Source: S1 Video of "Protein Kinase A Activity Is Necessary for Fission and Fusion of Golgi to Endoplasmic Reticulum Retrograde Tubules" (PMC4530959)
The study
The authors ask whether protein kinase A (PKA) activity regulates transport of Golgi proteins between the Golgi and the endoplasmic reticulum (ER). They treat cultured cells with the fungal metabolite brefeldin A (BFA), with or without PKA inhibitors, and follow Golgi matrix and Golgi transmembrane proteins in fixed and live cells.

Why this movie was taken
It is the BFA-only condition, with no PKA inhibitor, for comparison with the inhibitor movies. A live NRK cell (rat kidney fibroblast line) expresses GFP-GRASP55, a medial-Golgi matrix protein tagged with GFP; the single grey channel shows where this protein is. Cells were held at 37°C on the microscope stage with a 60x oil objective and CCD camera, in 5 µg/ml BFA. Single panel, 63 frames. The printed clock runs from 01:20 to 09:25, read as minutes:seconds (in the paper's related figures, time after treatment began); this averages about 8 s per frame, but even spacing is not stated. Scale bar 10 µm.

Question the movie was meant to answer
What happens to the distribution of GFP-GRASP55 over time in a cell treated with BFA alone?

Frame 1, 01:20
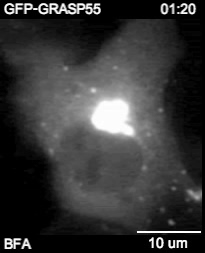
The Golgi of this NRK fibroblast is still a compact body 80 seconds into BFA: GFP-GRASP55 is concentrated in one mass about 6 µm across, pressed against the dimmer nucleus, with a short lobe along the nuclear edge. GRASP55 is a peripheral protein, anchored to the cytosolic face of medial cisternae by a lipid and by a golgin partner, where it helps link and organise the stacks. It therefore reports the matrix scaffold rather than the enzymes that span the membrane.

Normally, Arf1-GTP recruits COPI coats to Golgi membranes, and retrieval to the ER balances the cargo arriving from it. BFA traps Arf1 with its exchange factors, so coats fall off within about a minute; in other studies the Golgi then sends out tubules along microtubules and merges with the ER. The open question is whether the matrix protein follows, and how fast.

No tubules are visible yet, so coat loss, probably under way, has not visibly deformed the organelle. The mass is saturated, which would hide cisternal detail and modest early loss. The faint cytoplasmic haze is probably soluble or ER-associated GFP-GRASP55 plus out-of-focus light, and the scattered puncta may be small Golgi-derived carriers or elements near ER exit sites; this frame cannot tell which.

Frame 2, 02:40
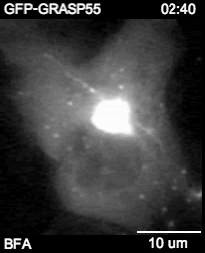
The Golgi has begun to tubulate. A thin process about 10 µm long now reaches from the Golgi toward the cell periphery, and a fainter one of about 5 µm leaves the opposite side, beside the nucleus. Neither was visible at 01:20, so the longer one extended at an average of at least 0.1 µm/s, slow enough for a kinesin pulling membrane along a microtubule. Its nearly straight path fits such a track, though microtubules are unlabelled. Without COPI coats, Golgi membrane probably no longer pinches off into vesicles and is drawn out instead.

Because GFP-GRASP55 marks these tubules, at least some of this matrix protein travels with the membrane. The long tubule is beaded and uneven, so parts may be thinning or breaking into carriers.

Most GRASP55 still sits in the juxtanuclear mass, whose lobe has merged into a more compact outline. Saturation still hides modest loss, and nothing yet shows fusion with the ER.

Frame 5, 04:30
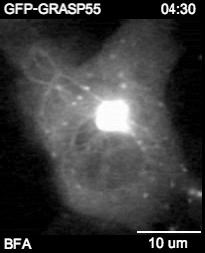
The Golgi has gone from putting out two tubules to feeding a branching network. GFP-GRASP55 now marks long, thin processes that fork, bend and appear to form loops toward the cell periphery, plus curved ones beside the nucleus. Most of this had formed by 04:20, though the clock skips the preceding 100 s, so the order of growth is unseen. Over the last 10 s individual tubules still reshape, and the peripheral loop becomes clearer, as expected of membrane pulled by motors along microtubules. Some junctions may be true fusions between tubules; others may simply be crossings.

The juxtanuclear mass has narrowed from about 6.5 to 5 µm, so membrane carrying GRASP55 is probably draining into the tubules, although compaction could contribute and saturation hides the amount lost. Bright beads on or near tubules could be local swellings or separate remnants.

The haze has not clearly risen and no distinct nuclear rim has appeared, so bulk merger with the ER is not evident. GRASP55 is spreading along Golgi-derived membrane while most remains in the Golgi.

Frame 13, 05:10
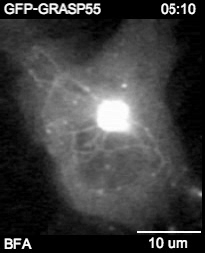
The tubule network is now spreading around the nucleus. Processes marked by GFP-GRASP55 lengthen and join into a polygonal mesh between the Golgi and the nucleus. A strand about 12 µm long spans the Golgi-facing nuclear edge by 05:10, and another curves about 8 µm around the flank, having largely arrived by 04:50. The mesh persists while its corners shift, so some contacts are probably fused three-way junctions rather than crossings. Other parts are less stable: an outer peripheral arc appears at 04:45–04:50, then fades.

The Golgi mass stays about 5 µm wide, so it feeds this growth without visibly shrinking, though saturation hides loss. Several scattered puncta fade or disappear. They may be fusing with tubules or losing GRASP55, but a small focus shift could also explain this.

The mesh resembles ER, and first contacts with it are possible. However, the strands are discrete, the haze has not clearly risen and no complete nuclear rim is lit, so GRASP55 has not visibly filled the ER.

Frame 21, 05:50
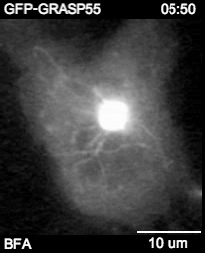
The Golgi is remodelling its tubules more than adding to them. Toward the periphery, the loop opens: its outer arm fades by about 05:25, leaving one hooked tubule. The base of this process looks like a stout stub about 2.5 µm long, while the stretch beyond it becomes faint. Membrane may be pulling back toward the Golgi, but spots outside the cell soften over the same seconds, so the link and the puncta that weaken here may only have left focus.

Beside the nucleus, two tubules from the Golgi thicken, and from about 05:35 one meets the strand along the nuclear edge. That junction persists to 05:50, so it is probably a fusion. Fine branches now cross the nucleus, presumably over its surface; one was faintly visible by 05:15.

The Golgi mass is slowly shrinking, its saturated area down by about an eighth since 05:10. Over the nucleus the haze has risen by about a tenth relative to the cell periphery. The first GRASP55 may be entering ER or nuclear envelope there, although unresolved tubules over the nucleus or the focus shift could contribute. No continuous nuclear rim is lit, and most GRASP55 remains in the Golgi.

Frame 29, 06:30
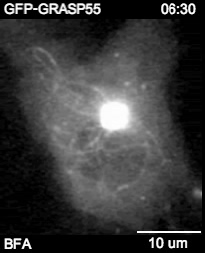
The Golgi keeps feeding the network, and GFP-GRASP55 now traces strands around much of the nucleus. From 06:15 one curves along the flank and far side, and by 06:25 they nearly encircle it; at 06:30 a bright segment about 2 µm long remains on the far edge. Tubules probably follow the nuclear surface, or GRASP55 may be entering patches of nuclear envelope. The outline is broken and uneven, so it is not the smooth rim expected if protein had filled the envelope.

Toward the periphery, several tubules fan out from the Golgi, and the hooked one appears as a narrow hairpin.

The focal plane softens until 06:10 and sharpens by 06:15, so some strands may have formed earlier. Puncta beside the Golgi and the peripheral process's link to it return at that moment, so they had probably been out of focus rather than lost.

The mass, about 4.5–5 µm wide, still holds most GRASP55. The haze over the nucleus is now about 15% higher than at 04:30 relative to the cell periphery, and it does not drop when focus sharpens. Some GRASP55 is therefore probably already spreading into perinuclear ER or nuclear envelope, although fine unresolved tubules there could give the same rise.

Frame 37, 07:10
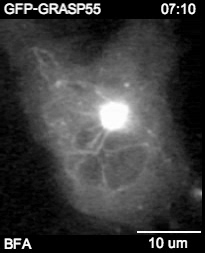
The Golgi's tubules are now rearranging into a more joined-up network. Two GFP-GRASP55 tubules, present since before 05:50, still run side by side from the juxtanuclear mass, and the strand along the nuclear edge is continuous with one of them. From there a straight branch about 5–6 µm long crosses the nucleus to its far side. It was clear around 06:05, weak after 06:15 and crisp again at 07:05–07:10, while the strand along the far nuclear flank dims slightly from 06:55. The two probably lie at different heights on the nuclear surface, so focus decides which looks sharper, and both appear to persist. The branch's straightness suggests a tubule under tension, although a fold in the nuclear envelope could also look like this.

Toward the periphery, the hairpin, already a narrow loop at 06:30, gains an outer arm by 06:40–06:45, and its base gathers into a bright node, probably a junction or local swelling. Fine arcs elsewhere come and go within seconds.

The mass, still about 4.5 µm wide, becomes angular, perhaps pulled where tubules leave, and its saturated area shrinks by about another tenth. It still holds most GRASP55, and the haze over the nucleus holds its raised level without climbing further.

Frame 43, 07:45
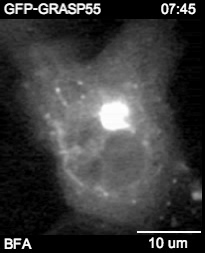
The Golgi's network appears to be giving way to separate pieces, but part of this change is a shift in focal plane. Between 07:20 and 07:30 the peripheral loop and the branches crossing the nucleus drop out together, while spots beyond the cell edge sharpen. The lost nuclear branches therefore probably lie over one face of the nucleus, now out of focus.

From 07:30 to 07:45, tubules between the Golgi and the periphery fade, leaving GFP-GRASP55 in bright puncta, one on a short tail. They may have broken into remnants or emptied into the ER, although continued focus drift could also hide the connections.

Around the nucleus, GRASP55 traces a fuller but uneven outline at 07:30–07:40, strongest along one flank. The flank strand has now been present, with small changes in sharpness, since 06:15. Either tubules lie stably along the nucleus, or GRASP55 is entering the nuclear envelope or nearby ER; a further rise of about 5% in the haze over the nucleus since 07:10 favours some entry.

The juxtanuclear mass, still about 4.5 µm wide, shows a notch and a short spur along the nucleus. It still holds most GRASP55, so bulk emptying into the ER has not happened.

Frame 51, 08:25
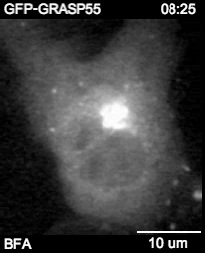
The Golgi now appears to be emptying GFP-GRASP55 into a diffuse pool, most likely the ER. The tubule along the nuclear flank loses its upper stretch by 08:05, while its lower arc lasts until about 08:10 and is almost gone by 08:20. The haze becomes smoother and somewhat brighter around the nucleus and Golgi, with a broad, faint perinuclear border in place of strands. In other BFA studies, fused tubules let Golgi membrane flow into the much larger ER, which would fit this. Release of GRASP55 into cytosol, or blur from focus drift, could also contribute.

The juxtanuclear mass is losing protein throughout this interval. Its saturated area falls steadily by nearly half between 07:45 and 08:25, while its outline narrows little and stays about 4.5–5 µm wide. Brightness is therefore draining from within the mass as well as from its edges: it becomes lobed after about 08:10, and by 08:25 darker gaps show inside it. The true loss is probably larger and earlier, because saturation hides the first part.

Several puncta stay sharp and nearly stationary without visible tubules. This argues against focus drift alone, and suggests that some matrix protein stays behind in remnants or near ER exit sites.

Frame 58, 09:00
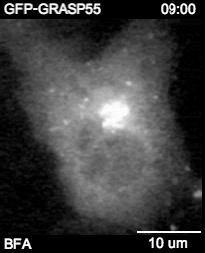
The Golgi is losing GFP-GRASP55 unevenly, and what remains is a ragged core rather than a smooth mass. The saturated area falls by about three quarters between 08:25 and 08:40, and from 08:30 to 08:55 the notch on one side deepens until the core resembles a folded band. Because this shape persists across many seconds, the gaps are probably real thinning or separation of membrane.

At 09:00 the notch partly fills and part of the core saturates again, but cytoplasm far from the Golgi brightens too and puncta sharpen. This reflects a display, exposure or focus change rather than GRASP55 returning: measured against the rest of the cell, the core has dropped by about a fifth since 08:25 and is still falling.

The core still spans about 4.5 µm, so it is dimming in place more than shrinking. That fits protein draining from the cisternae into a larger pool, or detaching from their surface; without an ER or enzyme marker the two cannot be separated.

The diffuse pool persists with no new long tubules. The faint nuclear border, visible until about 08:35, blurs by 09:00, so stable envelope labelling remains unproven. Several puncta near the Golgi still hold GRASP55, consistent with remnants that have not merged with the ER.

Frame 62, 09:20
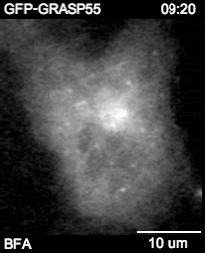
The Golgi's remaining core keeps draining GFP-GRASP55, perhaps faster than before, and loses its sharp shape. It is still partly saturated and lobed at 09:05, dims through 09:10, keeps only one strong patch by 09:15, and at 09:20 is a mottled patch grading into a broad halo. Measured against the rest of the cell, its excess brightness falls by about a quarter between 09:00 and 09:20, compared with about a sixth over the 30 s before 08:55.

The drop looks more sudden than it is. The whole cell brightens through 09:05, which briefly re-saturates the core, and focus shifts as spots outside the cell fade while puncta over the nucleus sharpen. The best reading is one continuous drain rather than a new collapse. Membrane emptying through connections into the much larger ER would fit; GRASP55 could instead be detaching into cytosol, since the halo does not resolve ER.

The haze over the nucleus rises only slightly further relative to the cell periphery, and no nuclear rim is clear. Several puncta outlast most of the core's brightness, and some shift position, so a minor pool of GRASP55 apparently remains in separate remnants or near ER exit sites.

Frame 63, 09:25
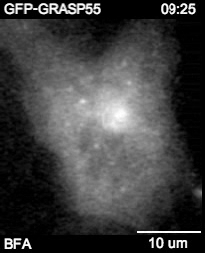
The Golgi's last core changes little in these final five seconds. The mottled patch of 09:20 is now brightest in one spot about 2 µm wide, but this sits on a dimmer core still about 4.5–5 µm across, and the core as a whole keeps the same excess over its surroundings. Rearranging membrane or a slight blur explains this better than another step of loss, and draining is not complete when the movie ends. A faint curved edge beside the spot may be leftover cisternal membrane.

Nearby, a short bar about 2 µm long is replaced by one compact punctum, perhaps a tubular remnant rounding up or one of two elements leaving focus. The puncta over the nucleus weaken; five seconds and unstable focus cannot show whether they emptied.

Across the movie, BFA alone takes GRASP55 from a compact Golgi through a tubule network to a mostly diffuse distribution, with a dimmed core and puncta. The matrix protein thus does not simply stay put. Redistribution into the ER remains the likeliest explanation, and other work on rapid ER stress reports GRASP55 partly in the ER while GM130 and GRASP65 stay in Golgi remnants (PMC6953117). Here the haze resolves neither reticulum nor nuclear rim, so release into cytosol is not excluded.

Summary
The Golgi keeps its shape through a balance of cargo arriving from the ER and COPI-dependent retrieval. BFA blocks Arf1 activation, so COPI coats are lost. GFP-GRASP55, anchored to the cytosolic face of medial cisternae, reports where the matrix goes. At 01:20 it sits in a compact juxtanuclear mass. By 02:40 the Golgi has sent out two tubules, and by 04:20–04:30 a branching network, presumably drawn along microtubules. From 05:10 to 07:10 tubules fork, join and trace the nuclear surface. Meanwhile the mass shrinks slowly, its saturated area down by about a third since 04:30, and haze over the nucleus rises by about 15% relative to the cell periphery. Between 07:30 and 08:25 distinct tubules disappear and the mass begins to drain: its saturated area nearly halves after 07:45 and gaps open in it. The core then dims steadily; relative to the rest of the cell it loses about half its excess brightness between 07:45 and 09:25. At the end a dim core about 4.5–5 µm wide, with a 2 µm bright spot, remains alongside scattered puncta. Membrane fusion with the ER is the likeliest cause, but no ER marker is present. Focus shifts (softening until 06:10, a jump at 07:20–07:30) hide or reveal tubules, and a brightening of the whole cell at 09:00–09:05 makes the last loss look abrupt.

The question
In BFA alone, GFP-GRASP55 leaves the compact Golgi: first into tubules (02:40–07:10), then into a mostly diffuse distribution with a dimmed core and puncta (08:25–09:25). The movie answers this descriptive question clearly for one cell; 01:20, 05:10, 07:10, 08:25 and 09:25 show the sequence. It answers only partly where the protein ends up. The raised perinuclear haze fits ER, and other work on rapid ER stress finds GRASP55 partly in the ER (PMC6953117), but neither reticulum nor a clear nuclear rim is resolved, so cytosolic release remains possible. Saturation prevents timing of early loss from the mass, and the movie ends before redistribution is complete. Alone it cannot show any role for PKA. In two companion movies with BFA plus a PKA inhibitor, GRASP55 stays in a Golgi-like mass far longer (to 23 and 51 min), so the loss seen here is not simply what BFA imaging always gives.

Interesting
1. The Golgi keeps a tubule network for at least three minutes before its core visibly drains, over roughly 100 s rather than in one sudden step. Productive fusion with the ER, rather than tubulation, may limit the rate. In the companion BFA movie, the enzyme GalT-YFP also tubulates first and then drains over minutes. Moderately confident of the delay, less of the cause, given saturation and focus drift. Test: unsaturated z-stacks with an ER marker and a Golgi enzyme, photobleaching the ER to detect continuity.

2. Haze over the nucleus rises from about 05:10, while tubules are still growing and before the core drains, and it does not fall when focus sharpens at 06:15. Some GRASP55 may therefore enter perinuclear ER early. Fairly confident of the rise, unsure whether it is ER or unresolved tubules. Test: image GRASP55 with ER and nuclear-envelope markers in three dimensions.

3. Tubules form polygons beside the nucleus and a straight branch across it (clear around 06:05 and 07:10). They may follow microtubules or ER on the nuclear surface. The pattern is clear; the guide is a guess. Test: image labelled microtubules, then depolymerise them before BFA.

4. Several puncta outlast most of the core's brightness (09:20–09:25). They may be matrix remnants near ER exit sites. Fairly sure that some persist, unsure of their identity. Test: co-image Sec31 and GM130 with GRASP55 for longer, tracking puncta from the start.

